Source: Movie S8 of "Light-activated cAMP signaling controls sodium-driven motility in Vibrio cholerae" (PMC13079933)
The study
The authors film swimming cells of V. cholerae O1 strain AJ10, a river isolate from Okinawa with a sodium-driven polar flagellum, under dim and bright light. They test whether the second messenger cAMP and the adenylyl cyclase CyaA, an enzyme that makes cAMP, play a part in motility.

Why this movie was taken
It belongs to a set comparing wild-type and cyaA-deleted cells. Here the cells are the ΔcyaA mutant, kept in the dim, with cAMP added to the medium (1 mM in the matching speed measurements; not stated for this movie). Single panel; labels read "ΔcyaA", "Light off" and "cAMP added" in both the first and last frames. The paper describes its motility videos as dark-field, so cells appear bright on black; there is no fluorescent marker. Recordings were made at 60 frames per second for 10 to 20 s, but the timing of this 210-frame file is not stated. No clock or scale bar is visible in the first and last frames.

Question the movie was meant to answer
How do cells lacking cyaA move in the dim when cAMP is supplied from outside?

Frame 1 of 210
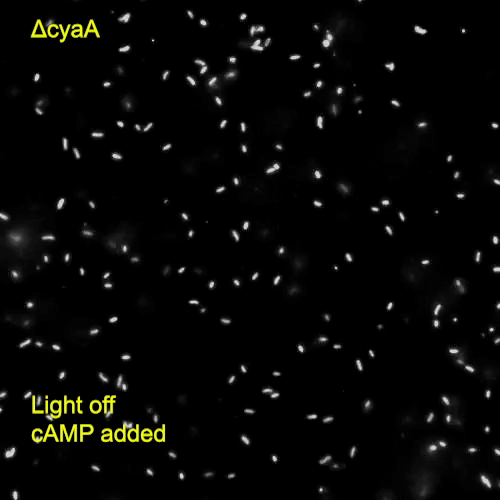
These are V. cholerae cells, rods that each swim with one polar flagellum. In Vibrio generally, sodium ions flowing inward through the PomA/PomB stators turn the flagellar motor; the cell is pushed forward when the motor spins one way, and pulled back or reoriented when it switches. CyaA makes cAMP from ATP, and cAMP bound to the regulator CRP controls many genes, including, in other V. cholerae work, ones needed for flagellar motility. Cells without cyaA should therefore have little or no cAMP of their own. Adding cAMP asks whether the missing messenger, rather than some other effect of the deletion, shapes how they swim in the dim. Its charge makes cAMP cross membranes poorly, so how much gets in is uncertain, and a response through new flagellar proteins would be slower than one acting on existing motors.

The mutant population is well dispersed: most cells are single short rods pointing in no common direction, with a few touching pairs or small groups that may be dividing or merely adjacent. Many lie in focus, while blurred ones sit at other depths. Scattering shows the cell bodies but not flagella, so one frame cannot tell swimming from drifting or stuck cells; displacement in later frames must decide that.

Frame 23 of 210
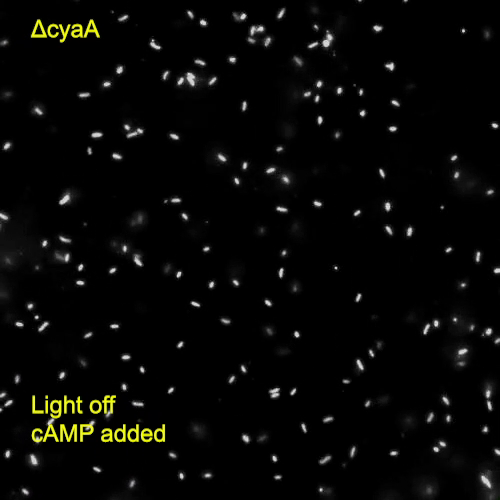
Many of these ΔcyaA cells are swimming, so their polar flagella are assembled and their motors powered. Neighbours travel in opposite directions: two pairs approach, pass and separate without visibly stopping, while small specks and many other rods stay put, so flow is not carrying them. The faster swimmers cover about five body lengths over these 22 frames, often along gentle curves. Near-surface swimmers in other flagellated bacteria curve because their counter-rotating body drags on the glass; that may apply here.

At least one motor also switches direction. An isolated rod near the top swims left, stops at about frame 8 and goes back to the right along its own axis, covering more than three body lengths without turning its body around. In other V. cholerae work, cells alternate between being pushed and pulled in this way (PMC8478464).

The mutants are not uniform. Some advance much more slowly, others hold position, and a few pivot in place, probably attached to the glass, so immobility need not mean a dead motor.

Swimming already under way shows that the mutant can move in the dim with cAMP supplied, but not that cAMP caused it; that needs the matching movie without cAMP.

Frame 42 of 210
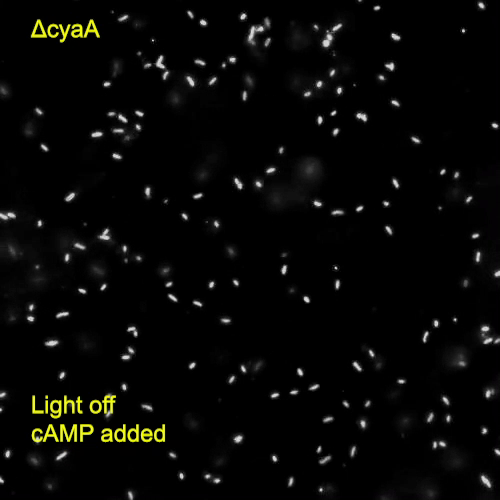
The swimming ΔcyaA cells hold their pace. One moves along its own long axis, covering four to five body lengths in 19 frames, much like the fast swimmers earlier. A bacterium this small has no coasting, because drag stops it almost at once when thrust ends, so this steady travel reports a continuously turning flagellum and, presumably, a stable sodium motive force.

Direction is less constant than speed. A rod in the left half, moving left, stops beside a small speck at about frame 29 and backs out along the same axis. At least three other isolated swimmers do the same near frames 32 and 33, each covering about two to three body lengths either way with the body still aligned. That is what a motor changing its sense of rotation would produce, so switching works in these mutants.

Slower neighbours cover only one to two body lengths, one swinging its axis as it goes. They may have weaker motors or more drag near the glass, or swim partly out of the focal plane. Other rods keep their places. Swimmers also exchange with the fluid at other depths: a blurred cell sharpens as it arrives, while another spreads into a broad haze, so in-plane tracks understate some speeds. Nothing suggests that the response to cAMP is still developing.

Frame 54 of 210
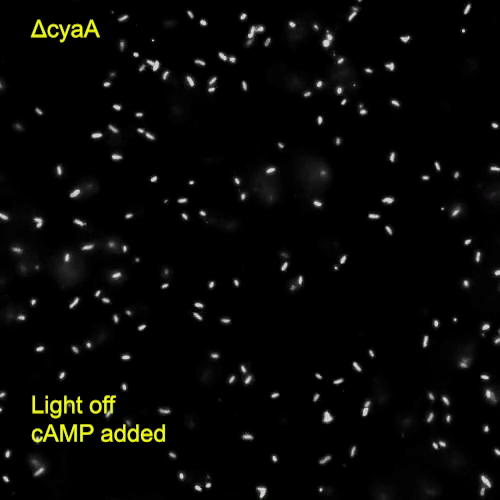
The ΔcyaA swimmers keep up their pace under flagellar thrust: several cover about two and a half body lengths in 12 frames, close to the earlier rate. The paths of at least four bend the same way, clockwise in this view, and one rod turns its axis along with its curving track. A shared handedness strengthens the idea of drag from a nearby surface, and probably means these cells turn their motors in the same sense; the viewing side is unknown, so it does not show whether they are pushing or pulling.

Motors keep switching. Three isolated cells reverse between frames 42 and 45, and one is the rod that backed away from the speck at about frame 29. It has now doubled back twice along nearly the same line, with no sharp sideways turn at either end.

Two touching pairs separate as their members swim off, so they were crossing paths, not dividing. In the lower right, though, a tilted rod that has not moved gains company: one swimmer reaches it from below, another from above, and by frame 54 they overlap as a compact group. A rod arriving just beside it stops there and starts to pivot, as an attached cell with a working motor would.

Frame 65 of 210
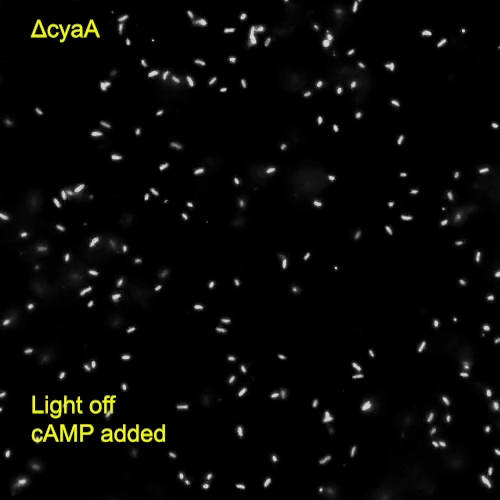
Most swimming ΔcyaA cells keep their flagellar thrust, and their paths still bend mainly clockwise: several move about two body lengths in 11 frames, as fast as before. One cell turns through more than a right angle, its body swinging smoothly along a tight arc. That gradual turn fits surface drag better than the sudden flick that other vibrios make after reversing.

A neighbour bends the opposite way, from sideways to almost straight up, without stopping. Near one surface, opposite curling could mean its motor turns in the other sense, so that it is pulled rather than pushed. It may instead lie near the other glass face or be deflected by flow, and I see no switch, so the shared handedness is common but not universal.

A V-shaped pair parts as its members swim away in opposite directions. Two longer rods advance slowly, one with its axis rocking; they may be nearing division and carry more drag. The population's mixed motility is otherwise unchanged.

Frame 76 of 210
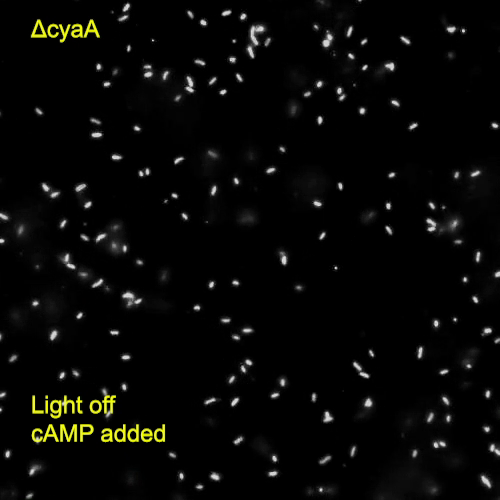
The swimming ΔcyaA cells keep a steady pace, about two to two and a half body lengths in 11 frames. One traces a clean quarter turn, from moving sideways to moving straight down, its body axis following the path without a pause or flick. This is another clockwise arc, as expected if surface drag is steering a motor that turns in one sense.

Switching continues as well. Below the field's centre, a short upright cell swims up, stops at about frame 72 and has backed down by most of a body length at frame 76, its axis unchanged.

Low speed need not mean an idle motor. The slow, longer rod that was rocking swings its axis back and forth several times while gaining only about half a body length. Probably its motor still turns and its body counter-rotates or precesses while drag or a weak attachment holds it back; frame sampling could hide the true rate.

A crowded group in the left half disperses as its swimmers leave and one rod stays, so those contacts were passing ones. Three other cells now overlap after one swims in and another turns into a creeping rod; whether they stick is still open. I see no population-wide change in speed.

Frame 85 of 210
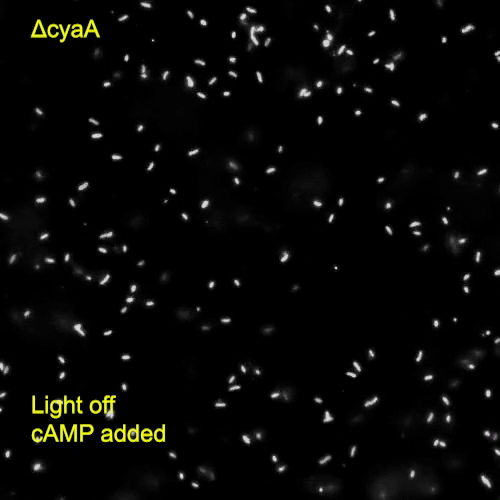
The ΔcyaA swimmers still have thrust to spare, enough to pull out of close contact. The overlapping cells left undecided last time resolve into at least four rods: three move off in different directions while one stays nearly in place, so they were not firmly stuck. A rod that lay against a stationary neighbour also swims clear. Two others, a larger rod and a slower one, have just met and still overlap, which is too brief to call adhesion.

The faster cells cover about two body lengths or slightly more in 9 frames, as before. One swings its axis through roughly a right angle, heading down, then sideways, then up, in another smooth clockwise arc without a flick, which again fits surface drag on a steadily turning motor. A V-shaped pair parts, and one member blurs as it climbs or sinks out of focus.

The long rocking rod keeps swinging its axis but gains only about half a body length. I see no clear reversal and no drift in the population's speed.

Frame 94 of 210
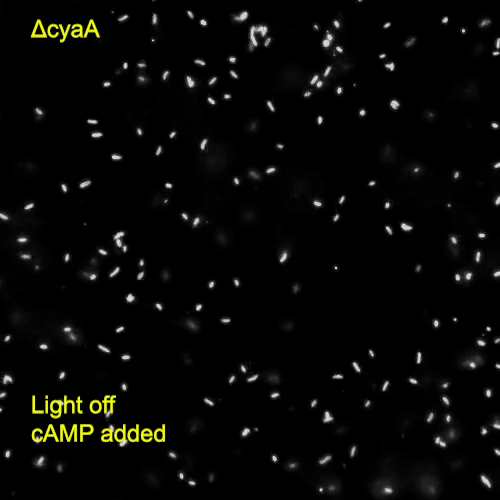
The ΔcyaA swimmers again part after contact without a lasting stop, so the encounter I left open was not adhesion. The larger rod slides off its slower partner and swims about two body lengths along its own axis, while the partner backs away from the meeting point by roughly one. That weakens my suggestion that length and drag explain the slow long rods. A long cell can match the short ones, so motor output, surface contact or weak attachment probably matters more.

Near the left edge, two cells swim the same way, side by side, covering about two to two and a half body lengths in 9 frames. One veers gently clockwise, while a slower cell above them bends the other way, another exception to the common handedness.

Contacts keep forming: one rod creeps up to a stationary neighbour and overlaps it as a third swims clear. In the left-hand crowd, a slow rod stops at about frame 89 and backs up by roughly half a body length along its own axis, so its motor has probably switched. Overall speed does not change, so motility under cAMP looks steady.

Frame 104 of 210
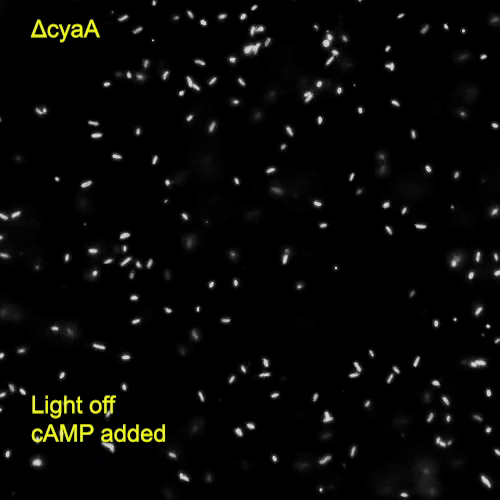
The ΔcyaA motors switch direction in several cells at once. Left of centre, an isolated rod swims up, stops at about frame 97 and backs down along the same line, its axis hardly changing. The larger rod that slid off its partner also reverses at about frame 97 after swimming several body lengths, and two more swimmers, one near the top and one lower down, back up between frames 92 and 96. A body that keeps its axis while its travel flips is the signature of a motor changing its sense of rotation, not of a collision or a U-turn.

Close contact still does not hold the swimmers. In the left-hand crowd, one of two overlapping rods swims about two body lengths straight up while its partner stays nearly in place, tilting. From the cluster above, another slides out from beside its neighbours, heads down and curves left in a further clockwise arc.

One cell leaves a stationary neighbour and fades progressively into haze while moving down, so it is not confined to the surface. A slower rod gains only about one body length as its axis swings repeatedly, which suggests that its body is counter-rotating against a turning flagellum. I see no population-wide change in speed.

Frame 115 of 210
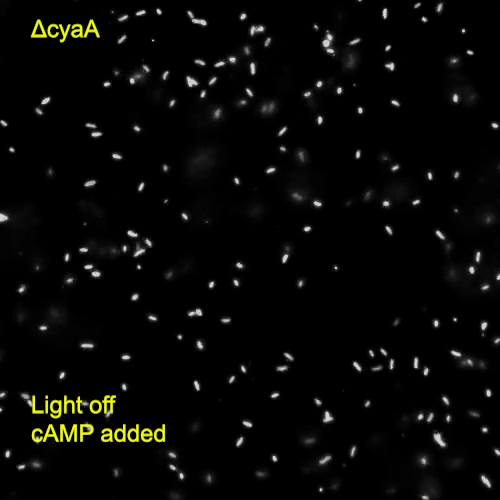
The ΔcyaA swimmers hold their thrust, and crowding remains mostly transient. The dense cluster near the top breaks up as one cell swims straight down and another crosses down and left, past a stationary neighbour. From the overlapping pair to its right, one rod pulls free and covers about three body lengths in nine frames, at or slightly above the usual pace, while its partner stays put.

Not every contact parts. A V-shaped pair keeps its place and stays joined throughout, so my earlier emphasis on passing contacts was too broad. These two may be attached to the glass, stuck together or finishing division.

Path bending is again mixed. A descending cell bends clockwise as it blurs, but another turns gently counterclockwise from up-right toward straight up. Opposite motor rotation is a real possibility, because motors are switching: at least three isolated cells in the right half reverse between frames 111 and 114, each keeping its axis. The rod left of centre that reversed at about frame 97 is still backing away along the same line, so a run after a reversal can be long. Overall speed does not change, which still looks like an established state rather than a developing response to cAMP.

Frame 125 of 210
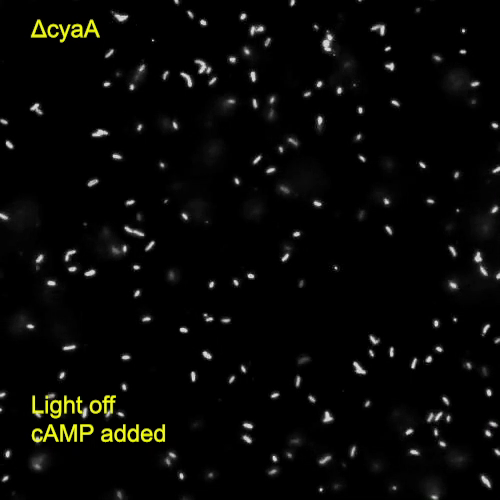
Some ΔcyaA cells spend their motor torque on turning rather than travel. A rod beside the T-shaped group in the lower right sweeps its axis clockwise through about half a turn in 10 frames, in successive small steps, while shifting only about half a body length. It has pivoted this way since it stopped there at about frame 53, through nearly three turns. It is probably held to the glass, perhaps by its flagellum; either way, its motor is evidently working. This is stronger evidence than the earlier rocking that poor progress need not mean low torque.

Free swimmers still cover roughly two to two and a half body lengths. One crosses a neighbour and arcs clockwise to straight down, while the neighbour blurs out of the plane; another, near the right edge, bends clockwise from left to up-left. Two isolated cells, one blurred and right of centre, the other in the left half, reverse near frames 117 and 119.

Contact goes both ways: a swimmer leaves a lower clump, while near the right edge a short rod reaches the foot of an upright rod that had been alone and overlaps it from about frame 122. The T-shaped group stays joined, so some attachments do last. I see no population-wide change in speed.

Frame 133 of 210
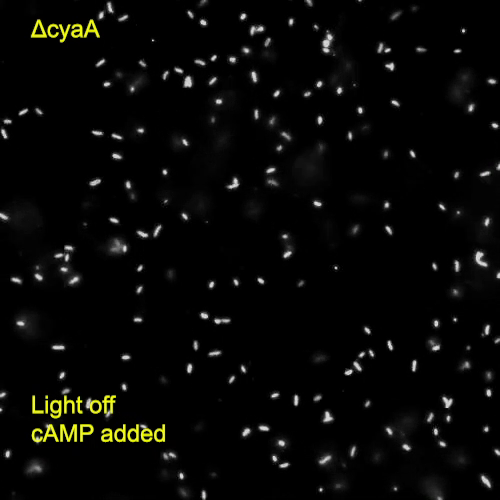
One ΔcyaA swimmer now completes a run, a reversal and what looks like a flick. The rod left of centre that reversed at about frame 97 backed away for nearly seven body lengths with its axis steady. Between about frames 124 and 129 it looks shorter, swings upright and heads off upward, changing its direction of travel by roughly 130 degrees. In other V. cholerae work, a backward run typically ends in such a sharp turn, near a right angle, when the motor returns to pushing and the hook buckles (PMC8478464). Its brief shortening means that it pitched partly out of the focal plane, so a tight surface-guided turn is not excluded, but the preceding reversal favours a flick.

The left-hand crowd keeps exchanging members. One rod swims up and then rightward into a touching pair, in another clockwise arc of nearly three body lengths over eight frames. Two overlapping or end-to-end pairs part. Near the right edge, a second rod swims onto the foot of the upright rod by about frame 128 and stays, making three cells in contact, and the T-shaped group also stays joined, so attached cells can hold some visitors.

Speeds remain mixed, with no population-wide change under cAMP.

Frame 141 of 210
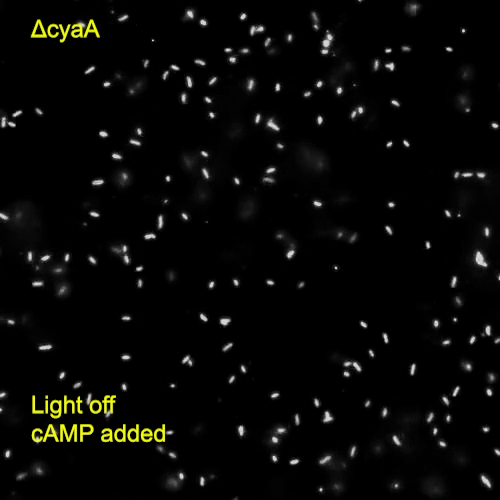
The ΔcyaA swimmers keep generating steady thrust, and brief contact does not seem to stall their motors. One rod leaves an L-shaped pair near the centre in nearly equal steps, covering two and a half to three body lengths in 8 frames, while its partner stays almost in place. It arcs clockwise from left to upward, its axis following the path, so surface drag remains the simplest explanation. In the left-hand crowd, two more cells bend clockwise at similar speeds, one rightward and down, the other upward.

Two adjacent slow rods instead turn counterclockwise while gaining about one body length or less, so the curvature is still mixed.

Near the right edge, two swimmers move leftward in file toward a stationary rod. The resulting line of three is a convergence of separate cells, not a dividing chain; whether they stick is open. The T-shaped group stays joined. Near the left edge, a swimmer slows and comes to rest at about frame 139, which may be the start of a reversal. I see no overall change in speed under cAMP.

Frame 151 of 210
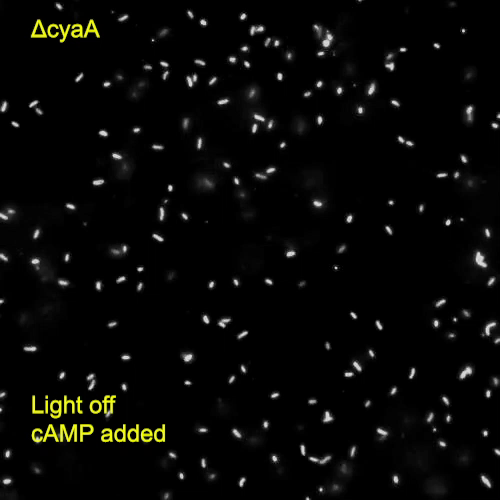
The ΔcyaA swimmers keep steady thrust, and the contact left open near the right edge was passing: one swimmer now lies about two body lengths to the left, beyond the rod that stayed put, and the other has apparently turned upward.

In the left half, one cell swims up about two and a half body lengths in nearly equal steps, its axis easing clockwise, while another turns from downward to down-left, also clockwise. Neither pauses. Other motors switch: an isolated cell just below the centre and a slower one in the left half reverse near frame 145, and the swimmer that came to rest near the left edge is now backing away along its own axis.

Two poorly advancing cells still show motor activity. The rod below the vertical stationary cell rocks between opposite tilts while gaining less than one body length, as a body precessing against its flagellum would. Higher up, a short rod pivots clockwise through roughly a right angle almost in place, at the same steady rate it has kept since about frame 55, suggesting attachment.

New contacts form as swimmers reach stationary neighbours; a curved chain near the bottom looks like converging rods, not one filament. The T-shaped group stays joined. I see no change in overall speed.

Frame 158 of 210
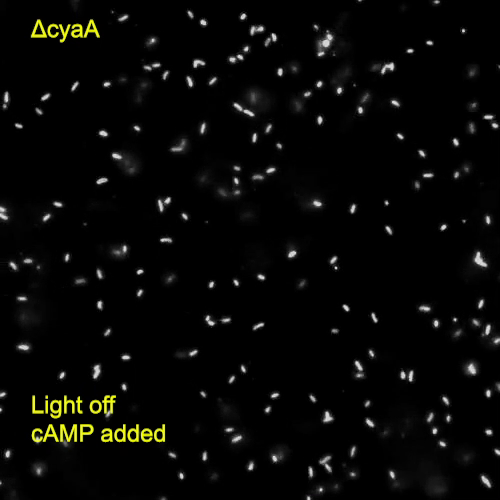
The ΔcyaA swimmers keep steady thrust: in the left half, one travels straight down about two body lengths in 7 frames, another bends from left to up-left, and a third from up to up-right. Both turns are clockwise, with each body axis following its path smoothly, as surface drag on a steadily turning motor would produce. Near the top, by contrast, a short cell that had pulled away from two neighbours turns back along its own axis from frame 151 and returns to them, so its motor has switched.

I called the vertical rod in the left half stationary, but it creeps up by more than half a body length and meets a slow cell coming down, forming a V. Below it, the rocking rod tilts and levels repeatedly while gaining less than one body length, so its motor probably still turns its body.

The curved chain near the bottom rearranges into separate rods, confirming that it was not one filament. A sharp rod and a blurred one also converge, but their difference in focus suggests crossing at different depths rather than contact. The T-shaped group stays joined. I see no overall change in speed under cAMP.

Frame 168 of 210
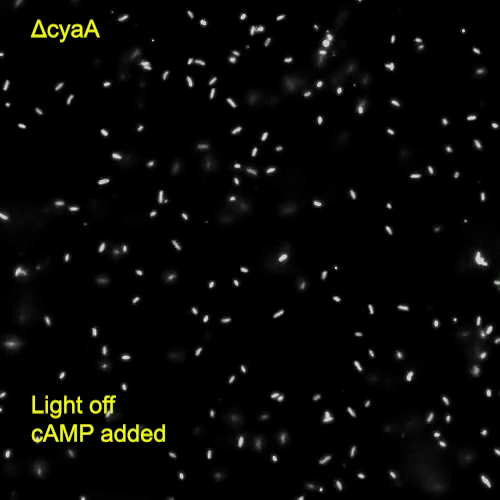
The ΔcyaA swimmers keep steady thrust, and the V in the left half was only a crossing: the slow cell passes over the upright rod and emerges below and to its left, while that rod keeps creeping up by more than half a body length. Further left, two rods meet side by side. One was swimming left; at about frame 162 it stops and backs to the right along its own axis, while the other comes up from the left, passes close beneath it and continues rightward. A crossing cannot explain this, because neither rod goes on to the left. Two more cells, one near the middle and one near the bottom, reverse at about the same time.

Other swimmers cover two to three body lengths in 10 frames, one almost straight up, another easing clockwise. The crossing pair that looked L-shaped separates as both cells blur, swimming out of the plane.

The rocking rod still swings its axis while gaining about one body length. A short cell pivots clockwise through about a right angle almost in place, again suggesting an attached cell with a working motor. Overall speed looks unchanged under cAMP.

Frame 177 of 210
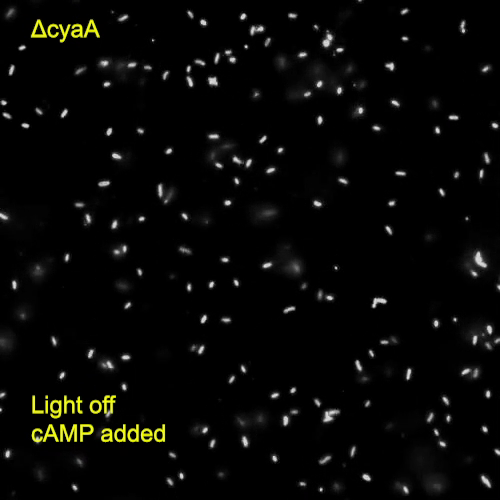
The swimming ΔcyaA cells keep steady thrust. In the left-hand crowd, one swims almost straight up across a stationary neighbour and continues without visibly slowing, covering about three body lengths in 9 frames. A second then swims up-left onto the same neighbour and overlaps it as an X, too recently to tell sticking from crossing. A blurred cell moving down toward the upright creeping rod makes another V; their difference in focus suggests separate depths.

Two short neighbouring cells each swing their axes clockwise, by about a right angle or less, almost in place. Weak attachment with working motors would explain both, and their shared direction fits motors turning in the same sense, though very tight circling could look alike. The rocking rod still tilts and levels with little progress.

Elsewhere, a swimmer meets an upright rod to form an L, and the T-shaped group gains an overlapping cell. I see no clear reversal or change in overall speed under cAMP.

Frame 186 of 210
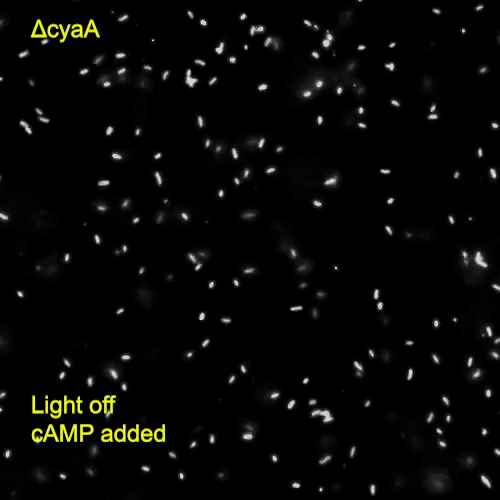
The ΔcyaA swimmers keep steady thrust, and both contacts I left open were transient. The X in the left-hand crowd separates when one rod swims left while its partner stays nearly in place; the swimmer then reaches the neighbouring upright pair and overlaps it. The V also parts, its blurred cell continuing down as the upright rod creeps up by nearly one body length, as expected for cells passing at different depths.

Clockwise bending still predominates there. A horizontal rod eases from leftward to almost straight up over about one and a half body lengths, and a short cell below it curves upward over about two. Neither pauses or flicks, again favouring surface drag on a steadily turning motor. A neighbour swings clockwise with little travel, probably held by drag or weak attachment.

Two isolated short cells in the left half instead reverse near frames 179 and 183, each backing along its own axis, so motor switching continues alongside the steady arcs.

The recent L lower right resolves into two rods nearly in line, while the T-shaped group remains joined but rearranged. I see no change in overall speed under cAMP.

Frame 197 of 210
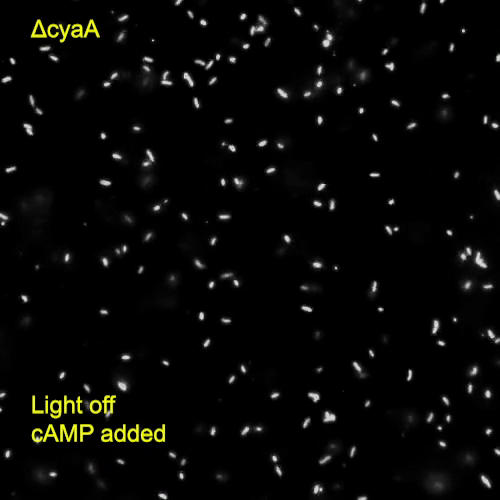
The ΔcyaA swimmers keep steady thrust, so the overlap left open in the left-hand crowd was another crossing: the swimmer slides off the upright pair, continues left and meets a different rod, forming an L. Below, two rods briefly form a V and then part, one moving up and the other down.

A short cell nearby gives one of the cleanest clockwise arcs so far. It swims up, then bends to the right over more than two body lengths, its axis turning with its path and no pause. A horizontal rod likewise eases from rightward to down-right. Both fit surface drag on a steadily turning motor. Elsewhere, in the upper right, an isolated cell that had been moving left backs away to the right from about frame 187 and then curves downward, so switching goes on.

Output still varies: an upright rod climbs only about one and a half body lengths, and a neighbour rocks almost in place. The T-shaped group is intact once its overlapping visitor has passed, and by frame 192 another short rod has settled into the notch between its arms, which makes it look more compact. I see no change in overall speed under cAMP.

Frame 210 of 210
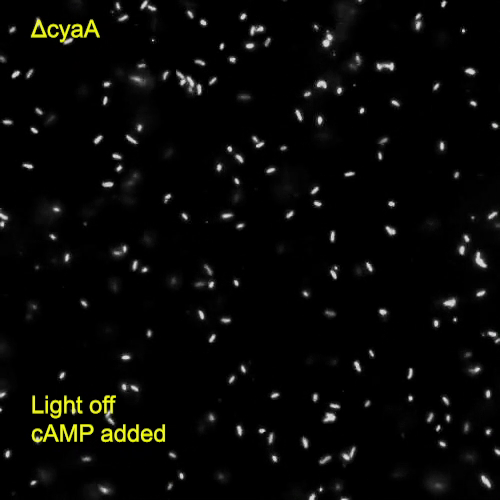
The ΔcyaA swimmers still have flagellar thrust as the movie ends. In the left-hand crowd, the L left open has parted: one rod swims left and blurs while its partner stays. Three cells nearby bend clockwise over about two body lengths or slightly more, one turning from up to right, without pausing or flicking. However, a rod leaving a V curves counterclockwise from up to up-left, so surface drag on motors turning in one sense may explain most arcs but not all. A short cell turns about a right angle almost in place, probably held back but powered. Near the centre, a horizontal rod swims left, stops at about frame 202 and backs to the right, one last clear reversal.

Across the movie, these mutants swim in the dim at a steady overall speed, with mixed output and repeated reversals, so both thrust and motor switching work. The response to cAMP, if any, was probably established before filming. Whether cAMP changed speed or switching, and whether it acted through CRP and gene expression or more directly, requires the untreated mutant, wild-type comparisons and timing of the addition.

